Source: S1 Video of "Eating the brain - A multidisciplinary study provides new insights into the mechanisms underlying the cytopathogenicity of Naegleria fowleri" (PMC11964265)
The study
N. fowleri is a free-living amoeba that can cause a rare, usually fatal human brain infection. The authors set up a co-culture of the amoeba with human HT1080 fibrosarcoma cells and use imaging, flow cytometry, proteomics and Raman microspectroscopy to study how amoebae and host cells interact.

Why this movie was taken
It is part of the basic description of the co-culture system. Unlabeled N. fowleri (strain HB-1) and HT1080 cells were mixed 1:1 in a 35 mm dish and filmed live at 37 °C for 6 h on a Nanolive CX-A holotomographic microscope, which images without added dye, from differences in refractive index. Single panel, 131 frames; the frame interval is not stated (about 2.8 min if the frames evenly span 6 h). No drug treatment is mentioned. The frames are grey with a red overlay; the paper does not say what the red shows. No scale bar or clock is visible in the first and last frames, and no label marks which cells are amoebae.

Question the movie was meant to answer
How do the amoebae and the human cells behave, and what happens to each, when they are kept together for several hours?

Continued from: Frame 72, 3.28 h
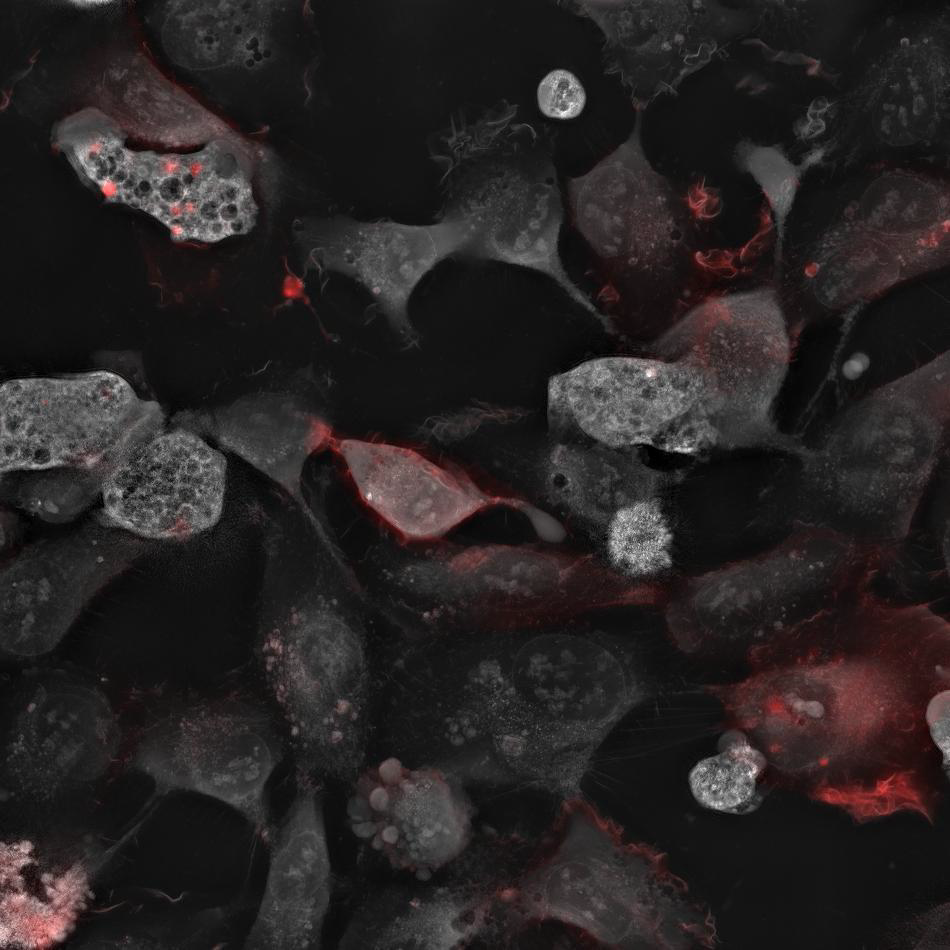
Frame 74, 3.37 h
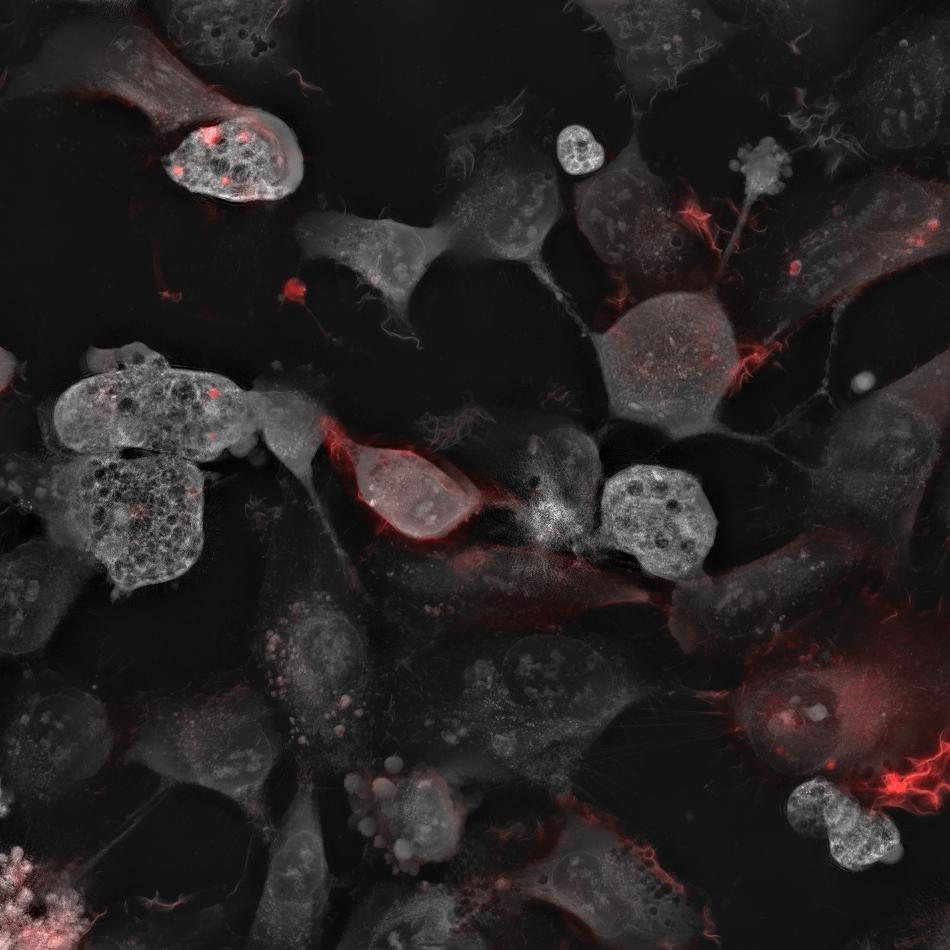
Two *N. fowleri* are now probably drawing on living HT1080 cells by their narrow ends. The trophozoite with overlay-positive spots slides along the upper host by 3.32 h, then gathers into a compact body at its tapered tip, with a smooth crescent of cytoplasm and a curved overlay-positive band beneath. This could be a food-cup around the tip, but a host flap lying over the amoeba would look similar.

At the left, another trophozoite sends a smooth lobe to a host cell by 3.32 h. By 3.37 h that host has narrowed and become denser, funnelling into the contact, with a few blebs beside it. Pulling or suction fits, as does contraction; no piece is seen passing in.

The large-nucleus cell keeps contracting into a smooth polygon held by beaded strands. An amoeba still touches its lower edge at 3.32 h but not at 3.37 h. The swelling on its arm blebs for a second time between 3.28 and 3.32 h while the main body does not, so cortical failure is local; the blebs remain after the amoeba has gone, and this time do not smooth out.

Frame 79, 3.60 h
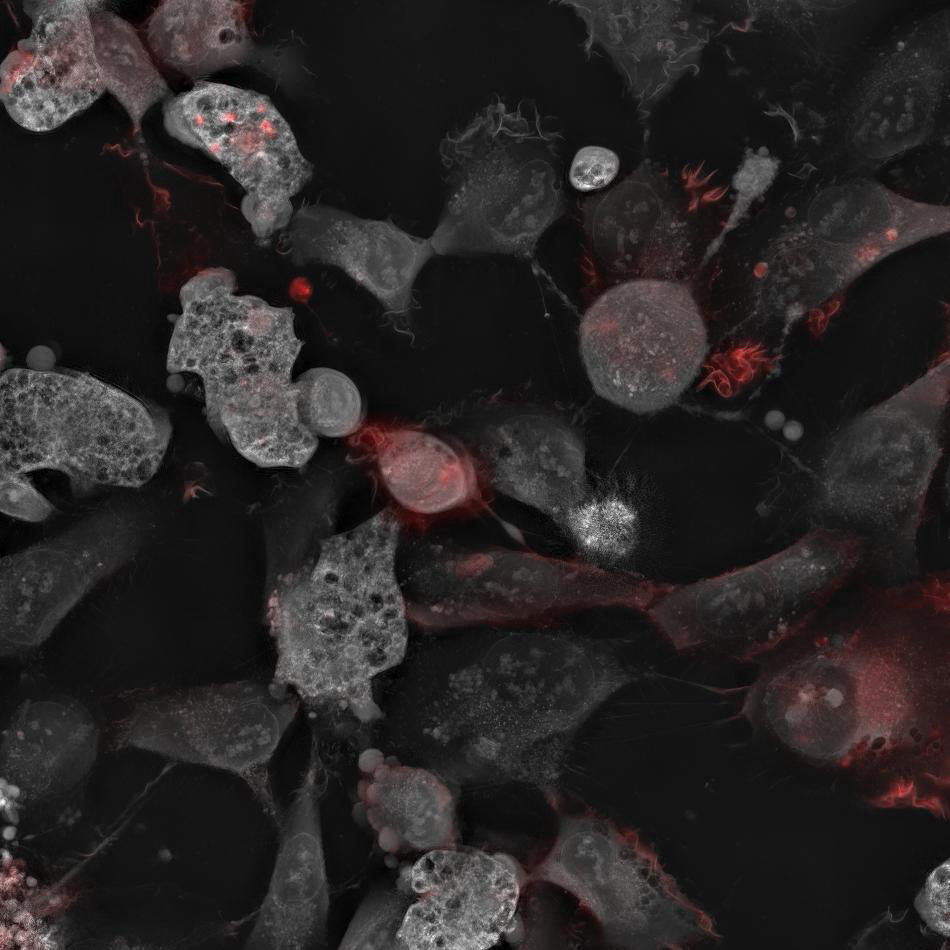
One *N. fowleri* is now gripping an HT1080 cell against its surface, without swallowing it. The host funnelling into the left amoeba loses its long tail and collapses into a small blebbing ball by 3.42 h. The trophozoite briefly parts from it, presses back, and partly overlaps it at 3.51 h, rather like a food-cup, though the ball's outer rim stays visible. By 3.60 h the host is a smooth ball against the amoeba's flank, still outside. Nibbling could have reduced it, but contraction alone might suffice.

A second trophozoite crosses the nearby contracted HT1080 cell, which smears out at 3.51 h and rounds again once the amoeba moves on. Its cortex therefore still holds.

A second spot-bearing trophozoite presses the upper host from above at 3.46 h, so overlay-positive spots do not mark one individual. The first leaves the upper host by 3.55 h and reaches toward the next cell; its earlier "cup" did not swallow the tip. The upper host shrinks between amoebae, leaving retraction threads.

The large-nucleus cell rounds to a smooth dome on a few threads without an amoeba touching it, as remaining adhesions probably fail.

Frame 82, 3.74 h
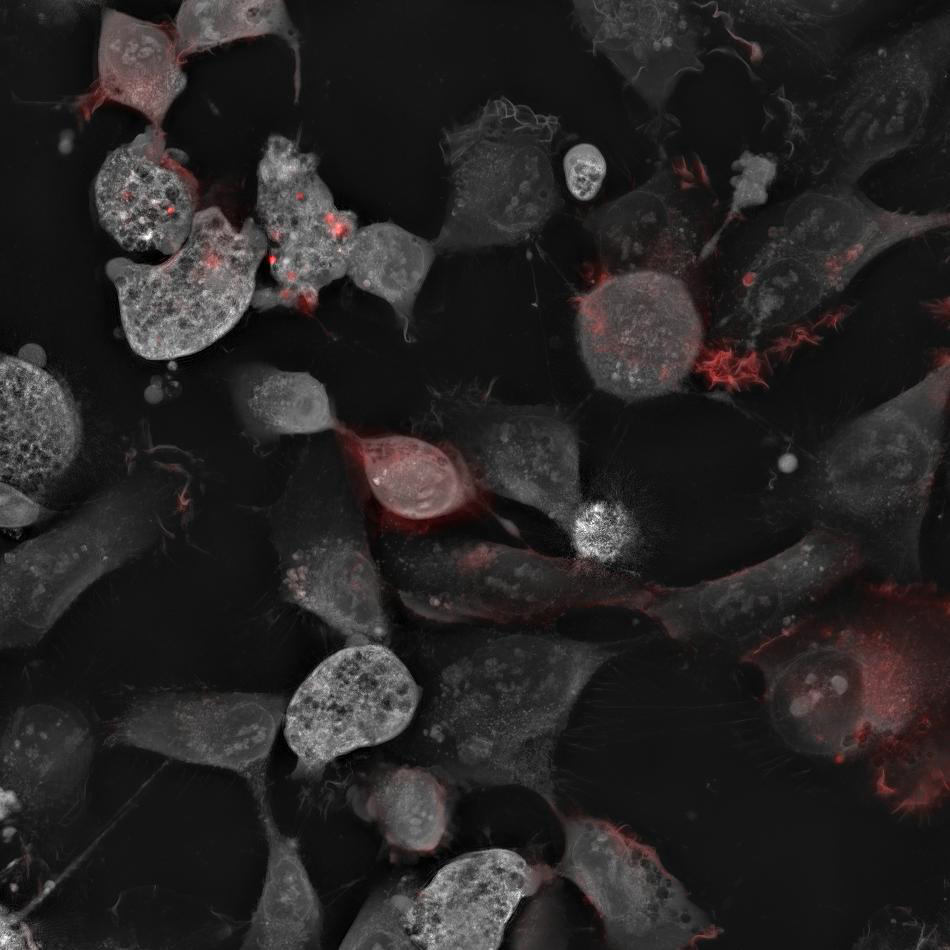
The *N. fowleri* trophozoites are sampling and releasing HT1080 cells more than swallowing them. The left amoeba stays attached to the host ball by a narrowing tail until 3.69 h, then crawls off. By 3.74 h the freed host is polygonal with a thin, flat margin, so adhesion and actin still work; contraction probably made the ball.

The amoeba with overlay-positive spots reaches the next host by 3.65 h. That cell has pulled in its broad side by 3.74 h, the same contact-then-contraction seen before. At 3.74 h the amoeba's base also covers the overlay-positive, threaded bead that had lain free since 3.09 h, so scavenged debris could supply its spots. A third trophozoite now gathers beneath the upper host's tip.

Another amoeba crawls off a flat host, leaving it intact. The lower amoeba overlaps the blebbing cell at 3.69 h and withdraws; the cell then has few blebs and looks smaller. Blebs may have been nibbled off or resorbed, but no bite is visible.

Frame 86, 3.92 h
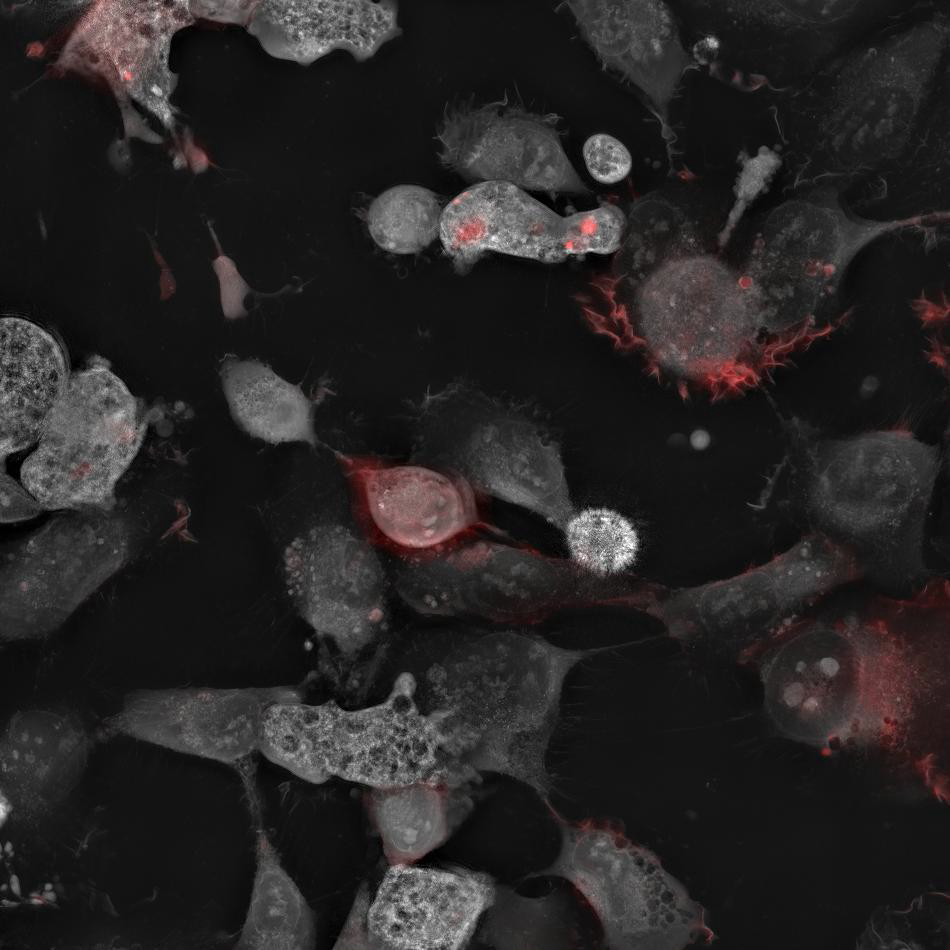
*N. fowleri* is probably tearing HT1080 cells and picking up loose pieces as well as sampling them. At 3.78 h the trophozoite beneath the upper host's tip moves off with host cytoplasm drawn into a strand along its flank. At 3.83 h it grips an overlay-positive flap in a cup-like rim, then by 3.88 h climbs toward the host body, trailing a smooth piece. By 3.92 h two small pieces without visible nuclei lie apart and the amoeba overlaps the host. Traction on adherent membrane would explain this, but the pieces' exact source is unclear and they were left behind, not eaten.

The threaded bead had a different fate. It lay in one place from 3.09 to 3.69 h; at 3.78 h a spot of the same size sits within the spot-bearing amoeba's outline, it travels with the amoeba at 3.83 h, and the dish where the bead lay is bare. Ingestion is likely, though a bead stuck beneath the cell would look alike.

That trophozoite leaves its last host a sphere, displaced and probably detached, then lies along the ruffled cell, which narrows and becomes denser: contact again precedes contraction.

The large-nucleus cell stays a smooth dome and slides over its flat neighbours, whose edges carry broad ruffles by 3.92 h.

Below, another amoeba spreads across several hosts and onto the blebbing cell, which remains unruptured.

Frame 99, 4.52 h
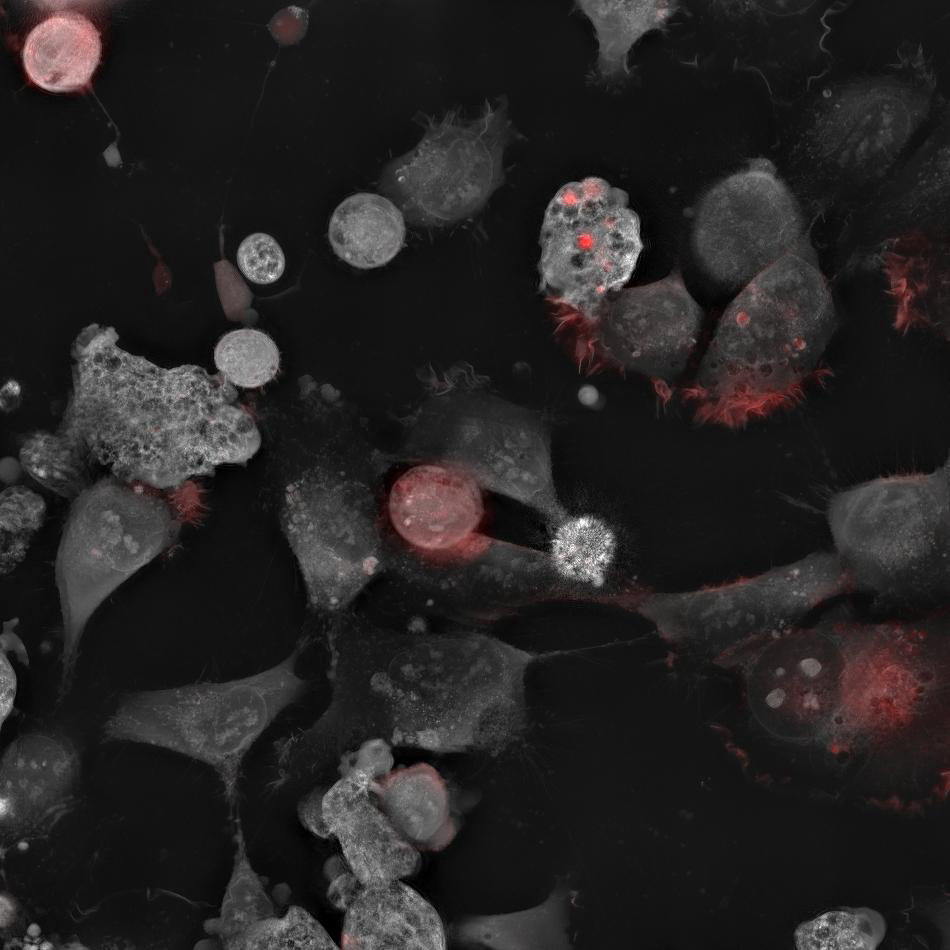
*N. fowleri* is now probably prying HT1080 cells off the dish rather than swallowing them whole. A vacuole-rich trophozoite crawls onto a flat host near the lower edge, one already full of its own dark vacuoles. The host has compacted by 4.02 h, is shifted to the edge of view at 4.06 h and is out of sight by 4.11 h. Displacement out of view is likelier than engulfment, since no host body shows inside the amoeba.

The spot-bearing trophozoite leaves the ruffled host, wanders off, and returns by 4.43 h to the fringed cluster. By 4.52 h the host it touches is small and denser and its fringe is narrower, repeating contact-then-contraction. Its vacuoles are larger, suggesting ongoing fluid uptake or digestion.

That cluster now resolves into separate cells: the large-nucleus cell, still a smooth dome, slides off two spread ones that carry the ruffles. Its thin arm shortens to a stub, probably drawn back in.

The torn upper host rounds up, tethered by one thread. The left polygonal host also becomes a sphere after an amoeba nears it at 4.11 h and touches it again at 4.29 h. The most strongly overlaid contracted host completes its rounding with no amoeba against it. None bursts. Amoebae crowd the blebbing cell, which is still unruptured.

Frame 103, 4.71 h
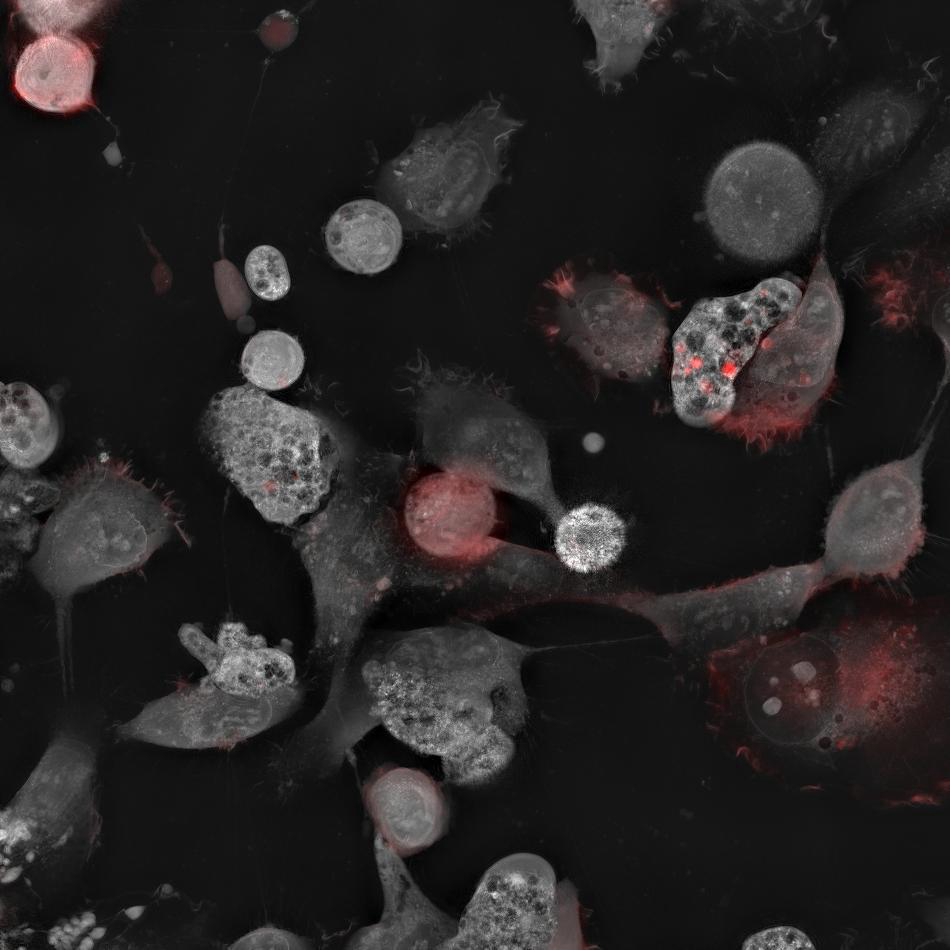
Two *N. fowleri* bodies that shared one outline now pull apart, either overlapping amoebae separating or one dividing. At the left, two amoebae had been pressed together, and at 4.57 h the large vacuolated body still shows one part lying over another, which favours separation. It stretches into a narrowed, two-part form by 4.62 h; by 4.66 h two unequal bodies lie apart, joined by a faint thread. In other amoebae, daughters pull themselves apart by traction, which would also fit the thread, but no nuclear division is visible. The smaller body then extends finger-like lobes over an elongated HT1080 cell, which shortens slightly to a spindle. That cell had already lost its lower tail before this contact.

The spot-bearing trophozoite overlaps a small host, which has round blebs at 4.62 h; once it moves on, they vanish and the host spreads with a ruffled edge. Contact injury can therefore be reversible. The next host narrows as the amoeba wraps along it.

The earlier blebbing cell, now free of amoebae, remains smooth and unruptured.

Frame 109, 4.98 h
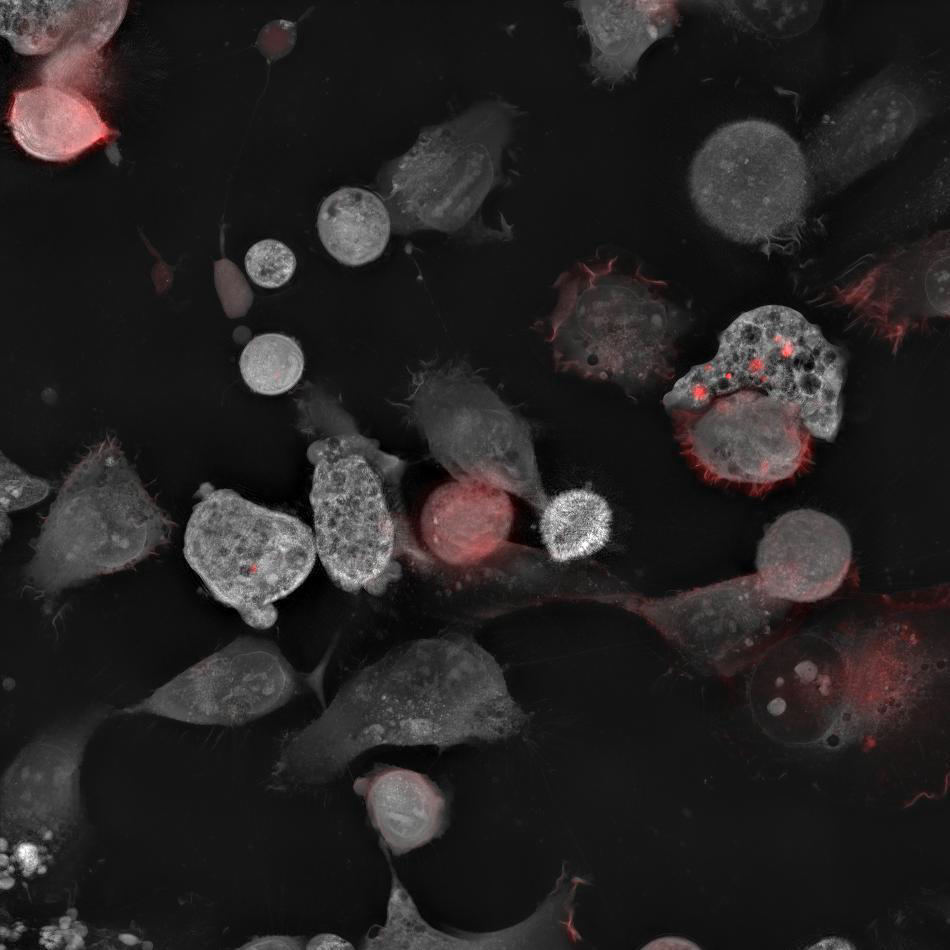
Several *N. fowleri* trophozoites have converged on one HT1080 cell and largely hide it. One crawls off the lower host by 4.80 h to join the small amoeba, and the two press against the long flat cell beside them while a third closes in from above. By 4.85 h that cell has narrowed where it can be seen and its lower arm is no longer visible; by 4.98 h only narrow portions show around an amoeba, with a small pronged foot of cytoplasm below that may still be joined to it underneath. Retraction fits, and nibbling could contribute, but no uptake is visible and the hidden part cannot be judged. One amoeba is lost from view by 4.89 h, its fate unclear.

The hosts just vacated stay flat with intact outlines, so outcomes differ between contacts. The spot-bearing trophozoite curves along its host, which loses its tapered arm by 4.75 h, is ringed by blebs as the amoeba pulls off at 4.80 h, loses them by 4.85 h and compacts to a fringed oval without being engulfed. This is a second case of blebs that come and go with one contact.

Nearby, a spindle-shaped HT1080 cell becomes a sphere by 4.89 h with no amoeba touching it; mitotic rounding is as plausible as injury.

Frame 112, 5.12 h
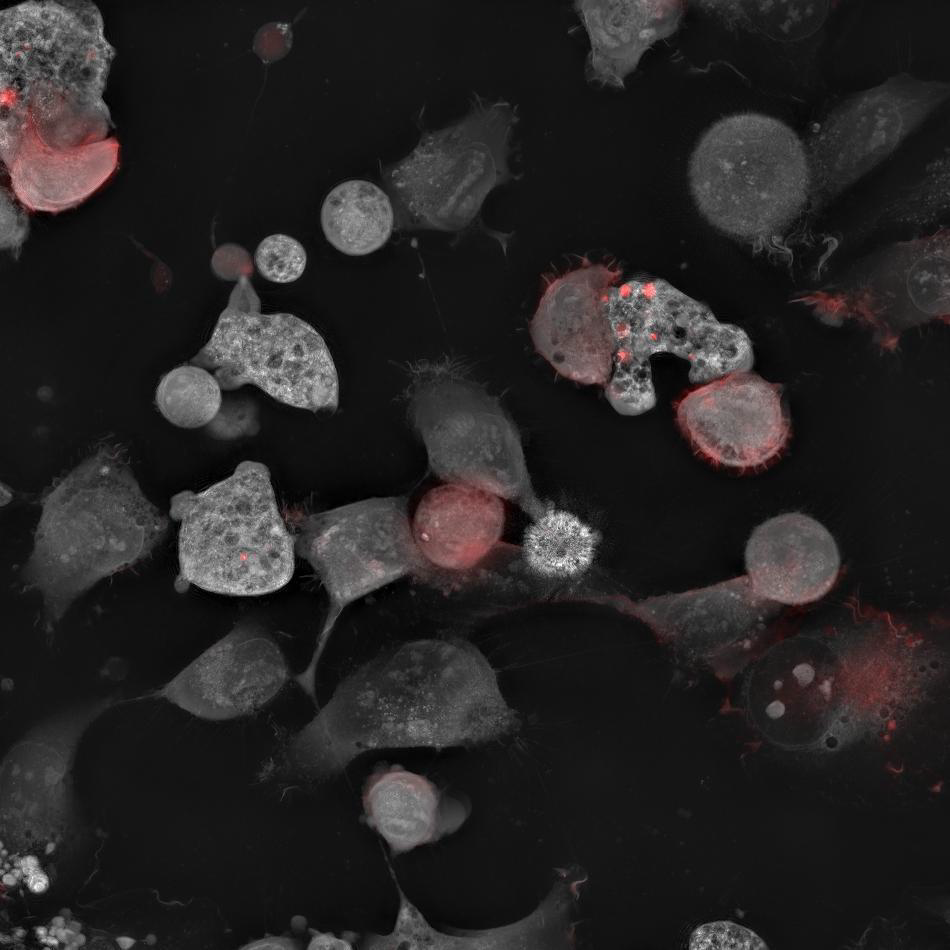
*N. fowleri* is still probing one target after another, and its contacts are mechanical. The amoeba on the long flat HT1080 cell crawls off by 5.03 h, uncovering an intact polygonal host whose arm still reaches the pronged foot.

The same amoeba touches the left host sphere, the former polygonal cell, with a small, cup-like lobe. The sphere shifts one way by 5.08 h and another by 5.12 h without being engulfed, so it is loosely held. A pointed process then meets a tethered, teardrop-shaped body, the smooth piece torn from the upper host at about 3.9 h, which rounds up as if tension were released.

The spot-bearing trophozoite stretches from its last host to the next, touching both by 5.12 h. The new host has narrowed and become denser, its contact side flattened, again suggesting compression or actomyosin contraction.

The round host below pushes out several large blebs by 5.08 h, then keeps one, unruptured. Its cortex is unstable with no amoeba visibly on it.

